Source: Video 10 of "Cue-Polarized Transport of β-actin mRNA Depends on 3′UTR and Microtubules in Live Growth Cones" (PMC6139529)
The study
The authors film fluorescently tagged RNA in axons and growth cones of Xenopus laevis retinal ganglion cells, and test how a guidance cue, RNA sequence and the cytoskeleton affect its transport.

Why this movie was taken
It belongs to the part on endogenous RNA. Embryos received fluorescent UTP, which is built into all kinds of RNA; eye primordia were then cultured and live axons filmed by spinning-disc confocal. No drug or cue is mentioned for it. Red is presumably Cy3-labelled RNA and green MitoTracker Green, marking mitochondria. Single merged panel; the axon itself is unlabelled. Printed clock (h:min:s) runs from 0 to just over 6 min in 337 frames, about 1.1 s apart (the last stamp is partly obscured). No scale bar is visible.

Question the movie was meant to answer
How do the RNA-labelled structures compare with mitochondria in position, shape and movement over time?

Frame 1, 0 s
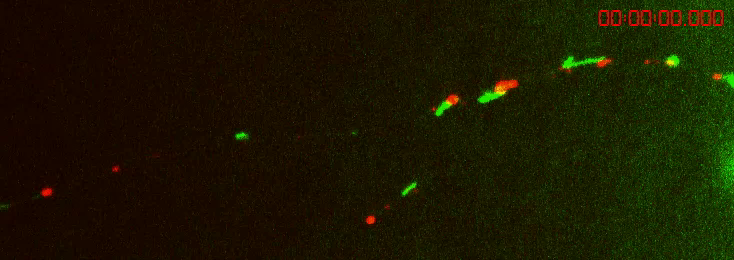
These are living axons of Xenopus retinal ganglion cells, thin processes that must supply a growth cone far from the cell body. RNA is packaged with proteins into granules, which kinesin and dynein carry along microtubules, and local translation of messages lets the growth cone respond quickly to guidance cues. Mitochondria use the same tracks, and many park where ATP is needed. Because labelled UTP enters every RNA class, the presumed Cy3 puncta could contain messenger, ribosomal or other RNA. The movie asks whether these structures behave like mitochondria, or even travel with them.

At the start, both cargoes are sparse and strung in single file, tracing an otherwise invisible axon and a second short stretch that is either a branch or a neighbouring axon. Most MitoTracker-labelled mitochondria are rods lying along the axon, though one near the glowing end is rounded and a small one far from it is compact; the RNA structures are mostly compact puncta, with a few larger, elongated clusters. Several RNA clusters abut or partly overlap a mitochondrion, often at its end, while other puncta and mitochondria sit alone. That could mean tethering, or simply crowding in a narrow axon below optical resolution; only shared movement would favour tethering. The diffuse MitoTracker glow at one end could come from the explant or from some other bright body nearby, so the direction of the cell body is only presumed.

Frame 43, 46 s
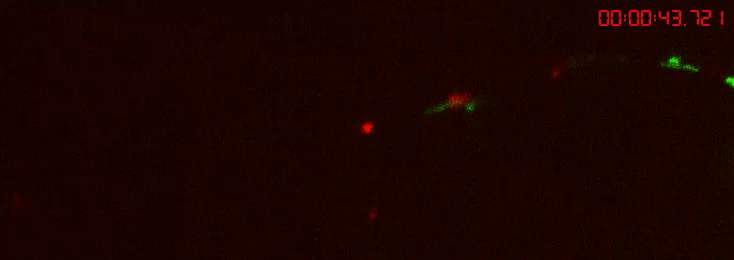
The RNA cargoes are moving more freely than the mitochondria, which weakens the idea that their initial contacts were stable tethers. A bright RNA punctum sets off from the mitochondrial pair at about 0:03 and runs outward, away from the presumed explant, across most of the visible axon by 0:25. It passes straight over the small compact mitochondrion, which does not move. The large RNA cluster leaves its mitochondrion toward the presumed explant side by 0:08, then reverses and passes back over the nearly stationary mitochondrion by 0:28 before slowing next to the pair. Such reversals fit granules carrying both kinesin and dynein, though motors are not visible here. A compact RNA punctum that had stayed at the neighbouring mitochondrion for nearly 30 s is clear of it by 0:32 and continues alone outward.

The rounded mitochondrion stays put while RNA overlaps it only briefly, as expected for passing traffic. Mitochondria are not all anchored: a slender one slides up beside it from the explant side between about 0:21 and 0:29. The general dimming, including of distant mitochondria, is more likely focus drift or bleaching than organelle loss.

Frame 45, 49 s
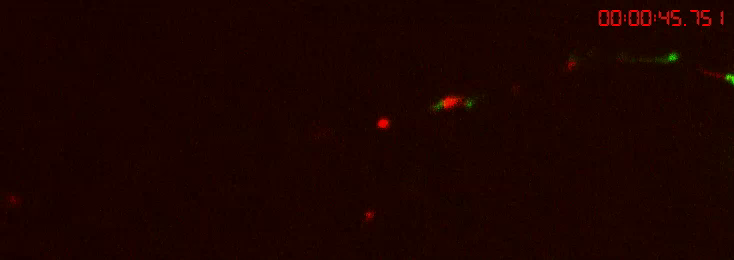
Both cargoes are moving in both directions, and the rule that mitochondria stay put holds for only some of them. Over about 2 s, the bright RNA punctum heads back toward the mitochondrial pair and the presumed explant side. If it is the one that left earlier, it has reversed. Fainter RNA puncta travel the other way, so opposing motors are probably both at work in this axon.

The slender mitochondrion slides past the rounded one, which stays still, and emerges beyond it. This supports the earlier guess that it came from the explant side, and suggests anchoring is decided organelle by organelle. A faint RNA spot at its leading end now could be a companion, but a single frame cannot show that.

At the pair, the large RNA cluster shifts away from the explant while the rod's far tip draws toward it and the rounder partner holds still. Such opposing motion argues against rigid tethering, although the rod may be shortening or partly hidden.

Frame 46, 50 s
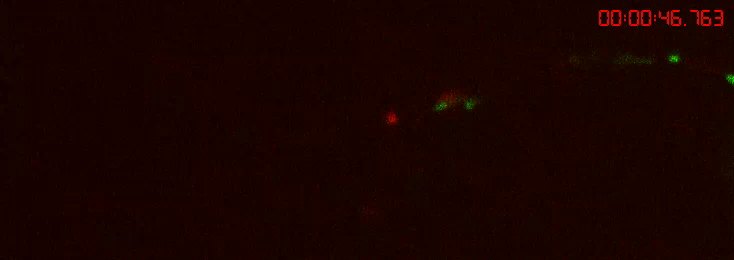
The compact RNA punctum is still moving along the axon toward the mitochondrial pair and the presumed explant side, so its return has now lasted about 3 s, probably under motor power. Over the 1 s on the clock it closes the gap while the pair stays almost still and the lower RNA punctum makes no comparable advance. Each granule seems to move or pause on its own, as expected if each carries its own motors.

The slender mitochondrion has slid on as well, since a gap now separates its trailing end from the stationary rounded one. Faint mitochondrial and RNA signals overlap beyond its leading end, but shared travel remains unproven.

The large RNA cluster has not necessarily detached from the pair: all three clear RNA structures shift sideways together, relative to the mitochondria, and dim, suggesting a channel offset and focus change. The small opposing motion at the pair, used earlier against tethering, is therefore weak evidence.

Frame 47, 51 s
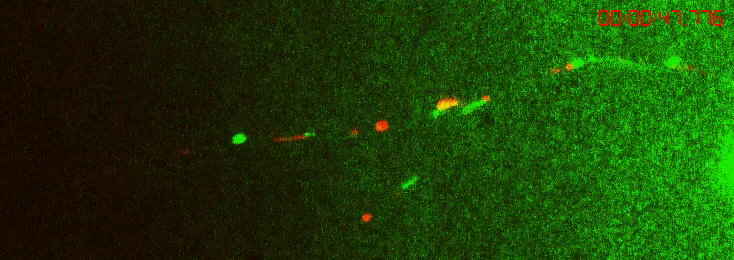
The axon's cargoes mostly hold their places over this second, while the compact RNA punctum does not continue its return toward the presumed explant side. It slips back slightly relative to the large RNA cluster, widening their gap by about half its own width. It has probably paused or reversed, as granules pulled by opposing motors can.

Mitochondria and faint RNA become visible again all along the axon as focus or exposure recovers, so the preceding dimming was not organelle loss. The large RNA cluster still overlaps one member of the mitochondrial pair, and a small RNA punctum sits at the other's explant-side end. The faint overlap beyond the slender mitochondrion resolves into RNA beside a compact mitochondrial signal, with little net movement. The slender mitochondrion itself now lies clear of the rounded one it passed, with its trailing end still separated by a gap, so its onward slide was real. The RNA contacts persist, but without clear shared travel they do not establish tethering.

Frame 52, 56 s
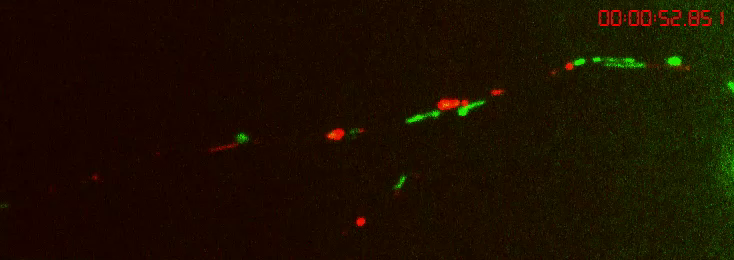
RNA and mitochondria are using this axon as a two-way road, and here they pass each other without travelling together. The compact RNA punctum's small backward slip becomes a run away from the presumed explant side. A compact mitochondrion that had lain beside elongated RNA moves the opposite way at similar speed. They overlap for about one frame near 0:52, then separate, so this contact was passing traffic, probably driven by opposing motors. A brighter RNA granule runs toward the explant about three times faster than either. It passes the small stationary mitochondrion farther out, while the faint elongated RNA passes the same organelle going outward, and then reaches and overlaps the compact RNA by 0:53.

At the pair, one mitochondrion slides or extends away from the explant from beneath the large RNA cluster, which stays put, giving better evidence against rigid tethering there. A small RNA punctum moves along the other, stationary member toward that cluster. The mitochondrion in the second stretch bends, showing its flexibility. The fading explant-side glow is probably a brightness change, since axonal mitochondria remain visible.

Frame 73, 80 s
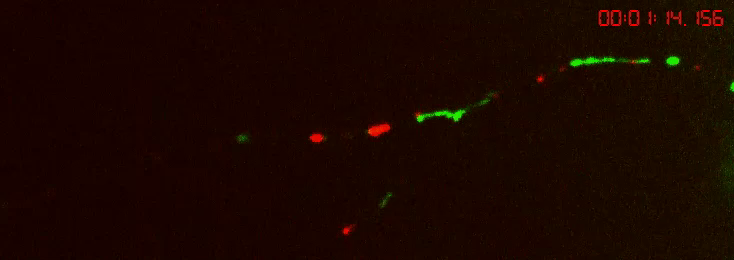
A single RNA granule now shows how fast and how independently RNA can travel here. The bright granule seen running toward the presumed explant crosses the compact RNA, the mitochondrial pair, the large RNA cluster, the beaded mitochondria and the rounded one, and leaves the field by about 1:06. It hardly changes speed and displaces no mitochondrion, as expected for a motor-driven run on a microtubule.

The large RNA cluster behaves differently. It moves toward the explant, pauses, reverses over the pair, lingers about 5 s, then leaves outward over the last 4 s, only slightly faster than when it reversed. One mitochondrion of the pair meanwhile slides the opposite way until it abuts its partner, the strongest evidence so far against stable tethering; the linger could be brief docking or crowding. A small RNA punctum stays near that mitochondrion's outer end.

Nearer the explant, two side-by-side mitochondria spread into one beaded line; fusion or end-to-end contact would look alike here. A punctum at their outer end probably leaves outward after a long stop. The compact RNA's outward run ends in a stall with a small reversal. In the second stretch, the mitochondrion moves outward, curls and straightens, while its neighbouring RNA only creeps.

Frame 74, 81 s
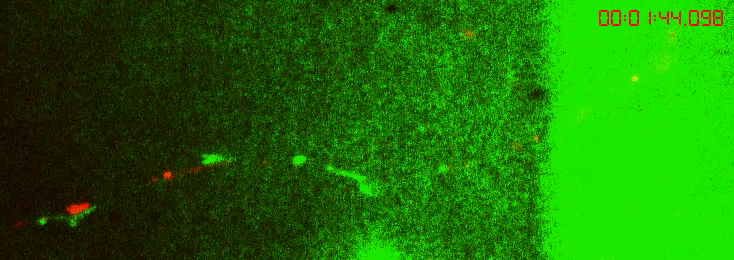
The same axon is probably still in view, with the field shifted about half its width toward the presumed explant. The mitochondria keep their order, and the rounded one keeps its spacing from the mitochondria on both sides, so these organelles look largely parked. The printed clock advances 30 s here, so the changes need not be fast. The saturating MitoTracker-channel signal that now fills the explant side ends in a straight vertical border, and the glow seen before now lies as a separate patch beside the axon. Neither looks like the edge of an explant. The bright block is more likely background, perhaps fresh and not yet bleached, so the cell-body direction remains presumed and no burst of mitochondrial activity is implied.

A large RNA cluster again overlaps the mitochondrial pair. If it is the one that left outward, it reversed once more, which fits repeated searching or a favoured docking site; the gap hides the route and leaves identity uncertain. A smaller RNA punctum lies almost where one lay before relative to the rounded mitochondrion, so it probably paused or was replaced.

The beaded mitochondrial line appears shorter, with faint RNA trailing alongside; part may have moved, shortened or dimmed. The second stretch is out of view.

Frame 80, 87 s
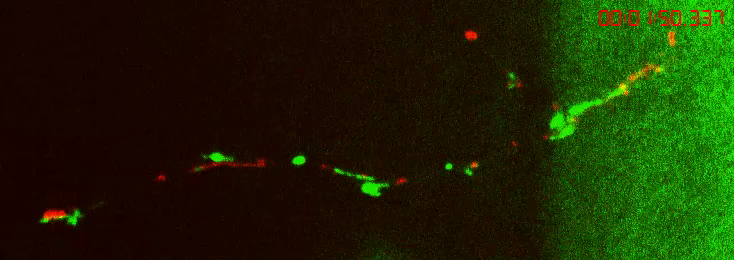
The large RNA cluster is moving outward again while the mitochondria beneath it stay parked. Over 6 s it slides steadily from the explant-side member of the pair to cover the outer one, so the renewed overlap was not lasting attachment; motor-driven movement past fixed organelles fits better. A small, faint RNA punctum runs outward several times faster until it nears the cluster around 1:47, while the punctum it left behind barely drifts. Such different speeds suggest each granule has its own mix of motors and pauses. On the explant side of the rounded mitochondrion, another RNA punctum passes a small parked mitochondrion and continues outward.

RNA beside the mitochondrion just outside the rounded one appears as a longer thread, possibly several granules in file, though part of this is recovered contrast.

As the haze clears, a mitochondria-rich stretch of axon with beaded RNA appears on the explant side. The saturated signal was therefore mostly background lying over ordinary axon, as its straight border suggested.

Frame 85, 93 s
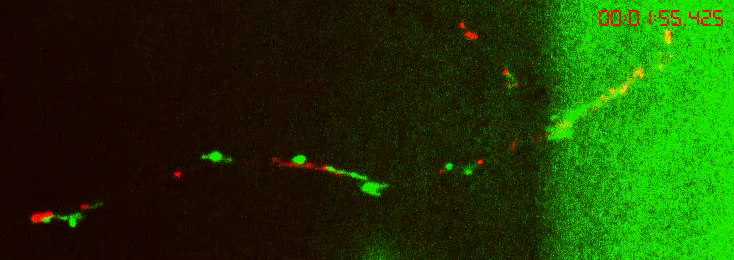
An elongated RNA structure now travels toward the presumed explant while the mitochondria it passes stay put. It starts alongside the mitochondrion just outside the rounded one, creeps until about 1:52, then moves roughly three times faster past the rounded organelle and overlaps the next. Its length hardly changes, so the earlier "several granules in file" now looks less likely than one elongated body or a tightly linked train. RNA riding on a membrane tubule is possible; in other work on these axons, RNA granules associate with endosomes (PMC6333918).

The large RNA cluster does the opposite, sliding outward to the tip of the mitochondrial pair, then stalling from about 1:54 with a slight backward shift. Other puncta move independently: one runs explant-ward from the mitochondrion on the explant side of the rounded one, while another follows the side process outward past a small mitochondrion. There, a bright RNA cluster elongates and resolves into two, by splitting or by uncovering a neighbour.

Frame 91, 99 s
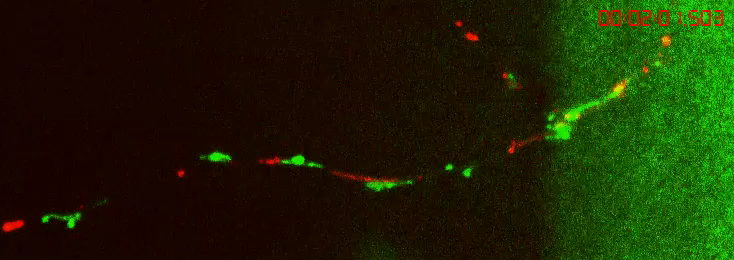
The elongated RNA and a slender mitochondrion now slide past each other along the same stretch, so even neighbouring cargoes are driven independently. The RNA moves toward the presumed explant until it lies along the next mitochondrion, then almost stops from about 1:59. The slender mitochondrion travels outward until it meets or overlaps the rounded one, which stays parked. The earlier statement that mitochondria passed by this RNA stay put therefore no longer holds for all of them.

The large RNA cluster's stall was temporary: it steps off the mitochondrial pair by 1:57, pauses, then moves outward again from about 2:00. The pair remains behind, which again argues against stable tethering. A small RNA punctum leaves the pair the opposite way and runs at nearly constant speed, about as fast as the granule that crossed the earlier field, passing a slower punctum at about 1:58. Probably it then passes the compact mitochondrion and joins RNA beside the rounded one, though similar puncta make its identity uncertain.

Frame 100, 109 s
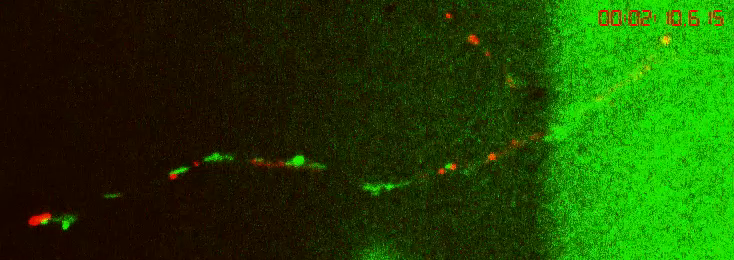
Both large RNA structures have reversed, so neither journey was a committed delivery. Over about 9 s by the clock, the elongated RNA leaves the mitochondrion where it had stalled and travels outward until it lies beneath the parked rounded one. The large RNA cluster keeps edging outward beyond the mitochondrial pair for about 5 s, then returns explant-ward from about 2:07 and overlaps the pair's outer end. Repeated return suggests searching or a favoured docking site, with the balance between opposing motors probably switching.

A slender mitochondrion emerges from the outer side of the compact one, by sliding past it or by fission. It reaches a nearly still RNA punctum, and both then shift slightly outward. This is the first hint of shared movement, but it is too brief to establish tethering.

Nearer the explant, the RNA streak resolves into several puncta, some filing outward past small mitochondria that stay put. In the side process, a punctum leaves its mitochondrion outward. Mitochondria nearest the explant fade under rising background, so their loss is unlikely.

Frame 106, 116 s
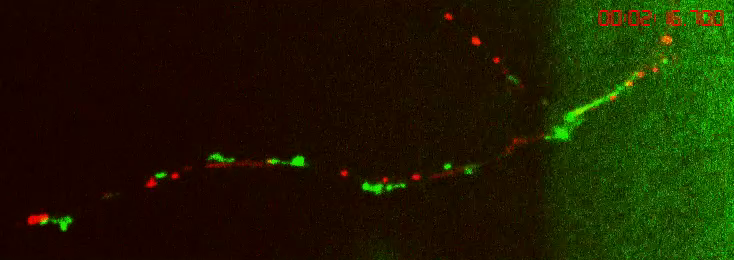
RNA granules are now using the axon in both directions while most mitochondria beside them hold still. At least three puncta file outward past the parked beaded mitochondrion at similar steady speeds, and two of them have left the small mitochondrion they flanked. The elongated RNA also keeps going outward, beyond the rounded mitochondrion and alongside the next one. Against this flow, a punctum leaves the outer pair by about 2:12, pauses, then runs toward the explant two to three times as fast as the file, crossing a slender mitochondrion without moving it. Motors acting on each granule, with microtubules as shared tracks, would explain this mixture.

The earlier hint of shared movement fades: the slender mitochondrion slides outward past its RNA punctum, overlaps it again at about 2:14, then separates by a small gap. The large RNA cluster only wavers at the pair's outer end, so that contact outlasts most others. In the side process, another punctum leaves a stationary mitochondrion outward. Clearing haze reveals explant-side mitochondria again, confirming they were not lost.

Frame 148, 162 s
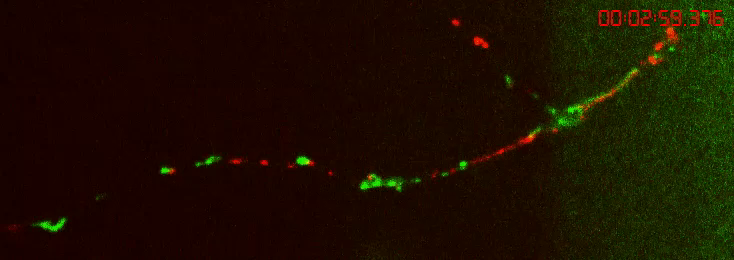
RNA here makes journeys along the whole visible axon, and for once RNA and a mitochondrion travel together. The punctum that left the outer pair runs on toward the presumed explant, passes every parked mitochondrion and reaches the junction with the side process by 2:30. The elongated RNA creeps outward to about 2:33, reverses, and then returns at nearly constant length past the rounded mitochondrion (2:48) and the beaded one (2:54) to the junction by 2:59. A rigid length over such a trip favours one elongated carrier or a tightly linked train.

A small mitochondrial piece leaves the rounded mitochondrion's side, reaches a waiting RNA punctum at 2:32, and the two move side by side for about 5 s until both stop at the beaded mitochondrion. This is the clearest shared run so far, although it is short; linked cargoes or two cargoes on one track would look alike.

The large RNA cluster returns over the pair, lingers until about 2:33, slides out along a thin mitochondrial extension and, after one brief step back, leaves the field by 2:55 without it. A slender mitochondrion slides explant-ward past the rounded one, which stays parked, and merges visually with the beaded line. In the side process, a punctum creeps outward and stops against another.

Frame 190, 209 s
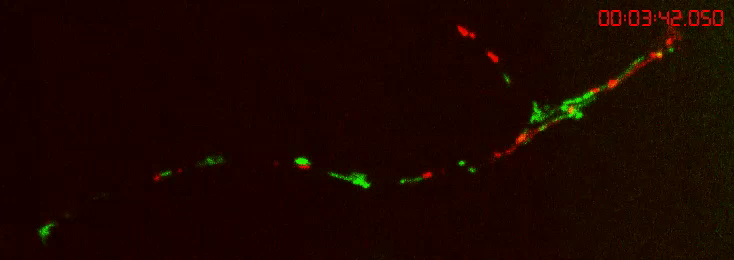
RNA advances and withdraws near the junction instead of flowing steadily outward. The long RNA thread draws back into the junction by about 3:03, extends again past the small parked mitochondria, lies free of the junction between about 3:22 and 3:27, then runs back by 3:31. While free it keeps roughly the length of the elongated RNA that arrived earlier, so it is probably the same shuttling carrier and not granules entering in file. On the explant side, RNA thins and then refills from about 3:34 as a clump advances outward past a tiny, motionless mitochondrion.

Mitochondria travel too. A slender one leaves the beaded line at about 3:01 and runs outward past the parked rounded one, reaching the next mitochondrion by about 3:13; a small one moves the other way toward the junction. The beaded line then separates by 3:27 into a compact body and a slender explant-side piece, by fission or by overlapping organelles sliding apart.

The RNA punctum that had stopped at the beaded mitochondrion stays there until about 3:30, close to a minute in all, then moves onto the slender piece and rests at its explant end. In the side process, stalled puncta drift back toward their stationary mitochondrion.

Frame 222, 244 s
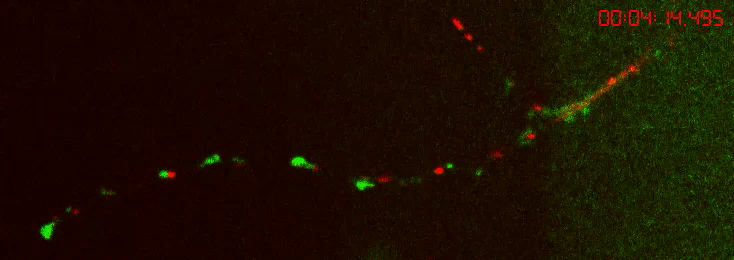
RNA gathers where the processes meet and then leaves outward as a file, while cargo in the side process also returns toward the junction. Part of what gathers has come back from farther out: the punctum resting on the slender mitochondrial piece departs toward the explant at about 3:45 and reaches the junction by 3:58, and a faster one overtakes it. From about 4:02 puncta stream outward, space apart and pass two small, parked mitochondria by 4:14. The stretch behind them fills to its RNA peak near 4:04 and is still well loaded at 4:14.

In the side process, the returning punctum stops at its mitochondrion for roughly 10 s, then moves on to the junction without it. This suggests the side process is a branch, although entry into the main axon is not shown. The outer RNA then begins to spread the same way.

Farther out, a punctum held at one end of a small mitochondrion for most of the interval crosses to its explant-side end by 4:14, so it changes position without leaving the organelle. A slender mitochondrion slides off the beaded one at about 3:54 and travels outward until it meets the rounded one, which stays parked.

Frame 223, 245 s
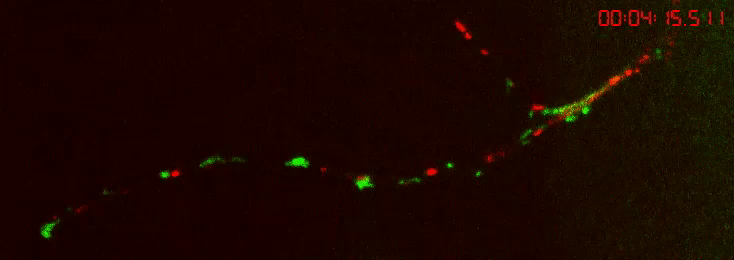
RNA keeps moving both ways along this axon while the mitochondria beside it hold almost still, even over this single second. The leading puncta of the file continue outward: one draws farther from a small, parked mitochondrion, and another follows at a similar pace. An RNA punctum near the junction instead shifts toward the explant past its mitochondrion, so not every granule there has joined the outward stream. Farther out, two puncta also step toward the explant, leaving clear gaps where they had abutted mitochondria. Steps in opposite directions cannot come from a channel offset alone, and fit motors switching or pausing on each granule.

In the side process, the outermost RNA still edges toward the junction. RNA on the explant side now appears as several distinct granules, favouring a file over one stretched body; because the haze clears at the same moment, their appearance is not evidence of new arrivals.

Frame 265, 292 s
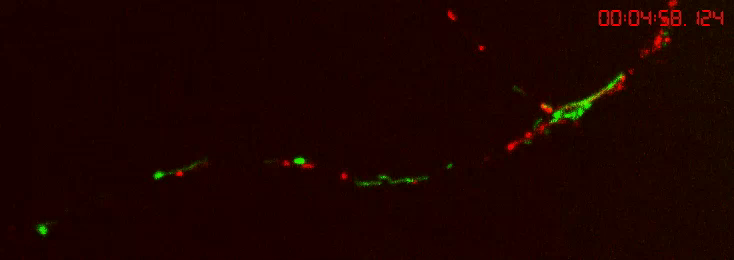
RNA keeps travelling without mitochondria while parked organelles stay put, and some mitochondria also rearrange. Over 43 s by the clock, RNA works outward across the beaded mitochondrion, stacking over it at 4:30, and reaches the stationary rounded one by about 4:35. Puncta then appear on both sides of it, so individual routes are uncertain.

Near the junction, the RNA thread extends outward until about 4:47, then its tip draws back and separate granules appear by 4:58. One end usually stays among junction RNA, so a carrier reaching out and withdrawing cannot be told from granules moving in file here.

In the side process, the innermost punctum probably passes its mitochondrion by 4:24 and reaches RNA waiting at the junction, strengthening the branch interpretation. The waiting cluster barely moves for over 30 s.

A slender mitochondrion slides outward past the rounded one and joins the next mitochondrion out by about 4:28; a body there then slides on until it meets the small one farther out at about 4:44. The beaded mitochondrion spreads into one line with its slender neighbour; fusion or overlap would look alike. RNA at the small mitochondrion crosses it, lingers, then crosses back by 4:58, suggesting temporary docking or repeated searching.

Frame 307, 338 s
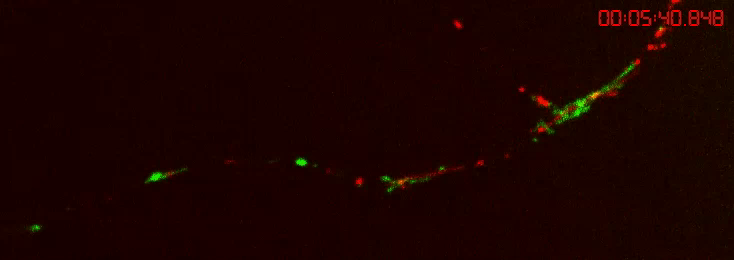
RNA is still handled separately from mitochondria, even where the two crowd together. A bright RNA punctum runs explant-ward across the beaded mitochondrion by about 5:06, and probably the same one then reverses and runs back over it to the parked rounded one by 5:20. From about 5:12 a long RNA thread leaves the junction, moves outward and slows beside the beaded mitochondrion by 5:40. Its length is roughly preserved even when it nearly stops at about 5:22–5:26, so it is not a motion streak, and an elongated carrier or tightly linked train fits best. The beaded mitochondrion's outer tip separates at about 5:22, by fission or by overlapping organelles sliding apart, leaving a forked end.

In the side process, a punctum runs inward, slows after 5:12 and halts behind the waiting RNA cluster. The cluster edges back slightly while its mitochondrion moves inward, so the two come to lie side by side; reaching the junction did not commit this RNA to entering the main axon.

Farther out, RNA passes the outermost mitochondrion at about 5:19 and leaves the field; RNA then runs back in toward the explant from about 5:25, by reversal or as a different granule. At the junction, RNA shifts among splayed mitochondrial strands, so overlap there probably reflects crowding.

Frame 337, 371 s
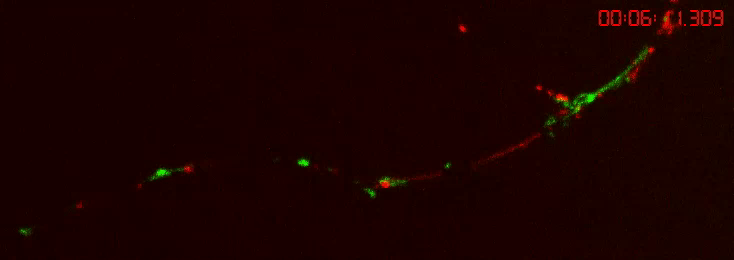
RNA is still shuttling along the axon while most mitochondria hold still, now in two long threads. The thread that had slowed over the beaded mitochondrion resumes outward and reaches the parked rounded one by about 5:56, then reverses, lying on the beaded mitochondrion's explant side by 6:11. A second thread extends from the junction after 5:51 and ends clear of it. Both stay elongated while moving, so an elongated carrier or tightly linked train remains likelier than a loose file, although granules swapping places would be missed.

The beaded mitochondrion's lower strand separates by about 5:54, by fission or by overlapping mitochondria sliding apart. A bright RNA punctum crosses onto the remaining body by 6:01 and stays on or beside it.

In the side process, the trailing punctum merges with the waiting cluster, then separates again. Their apparent advance is mostly the axon shifting explant-ward, so entry into the main axon remains unshown.

Across the whole movie, RNA meets mitochondria often, but only one clear shared run appears, lasting about 5 s (2:32–2:37). Most contacts look like chance passing. One small outer mitochondrion is different: RNA lies beside it in over 80% of frames after 2:12, about three times as often as beside the rounded one. Independent transport with selective, temporary docking fits best.

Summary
Retinal ganglion cell axons distribute RNA and mitochondria over long distances, probably with motors on shared microtubules. Here the two cargoes follow the same thin path but behave differently. At 0:00 several RNA clusters abut mitochondria. Soon RNA is moving both ways: one punctum runs outward across most of the field (0:03–0:25), and another runs toward the presumed explant across nearly all of it at constant speed (0:49–1:06), passing every mitochondrion on its route. The large RNA cluster passes over a mitochondrial pair, reverses, and leaves outward by about 1:14.

After the view shifts explant-ward (1:44 onward), a cluster, probably the same one, again visits the pair, reverses and leaves by 2:55. The rounded mitochondrion stays parked to the end, while slender ones slide and others lengthen or separate. An elongated RNA structure runs outward, reverses and returns to the junction at nearly constant length (2:33–2:59); similar threads shuttle there until 6:11. RNA gathers at the junction, partly from farther out, and then files outward past small parked mitochondria (3:45–4:14). In the side process, RNA moves inward but halts near the junction. Frequent reversals probably reflect opposing motors on each cargo.

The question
The movie answers it partly. In position, RNA and mitochondria share the axon and often touch (0:00, 2:01), but many of each lie alone. In shape, RNA ranges from compact puncta to large clusters and long threads (2:48, 5:58); mitochondria are rods, beads, curled or branched-looking bodies. In movement, RNA runs, pauses and reverses more often; many mitochondria stay parked, although some slide, including one that runs outward past the rounded one (3:01–3:13). Opposite travel around 0:52–1:14, and RNA leaving the pair between 2:33 and 2:55, argue most strongly against stable tethering. The exceptions are one shared run of about 5 s, by an RNA punctum and a small mitochondrial piece (2:32–2:37), and one outer mitochondrion that keeps RNA beside it for most of the last four minutes. So transport is mainly independent, with selective docking. Among the runs that could be followed, the fastest all went toward the presumed explant, but the sample is small. Channel offset, crowding, the view jump, uncertain identities and the missing scale bar prevent measured colocalisation or absolute speeds. The cell-body direction is also only presumed, because the bright background has a straight border and is not clearly the explant.

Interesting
RNA seems to dock at particular mitochondria. It lies beside one small outer mitochondrion in over 80% of frames after 2:12, against about 30% at the rounded one, and the large cluster probably returned repeatedly to one pair (0:08–2:38). In other work on these axons, RNA-bearing late endosomes often pause on mitochondria, and Rab7a endosomes keep such contacts for over 2 min (PMC6333918). This could be a site of local translation, or an obstacle in a narrow axon. I am confident of the occupancy, less so that it is one granule, and unsure of the cause. Test with an endosome marker and a translation reporter.

Some RNA forms threads that keep their length while moving and while stalled (1:50–1:55, 2:45–2:56, 5:12–6:02), so motion blur is unlikely. They may be RNA on membrane tubules, such as endosomes, or linked granule trains. I am fairly sure of the shape, unsure of its composition. Test with an endosome marker and faster, super-resolved, simultaneous imaging.

RNA gathers and waits near the junction, while side-process RNA stops beside other RNA (4:30–6:11). In retinal axons in vivo, RNA granules dock where branches emerge and enter stabilised branches (PMC5563073), so the junction may be a docking or sorting point, or simply crowded. My confidence is low, because the branch itself is unlabelled. Test with a membrane label, microtubule plus-end tracking and photoconvertible RNA.

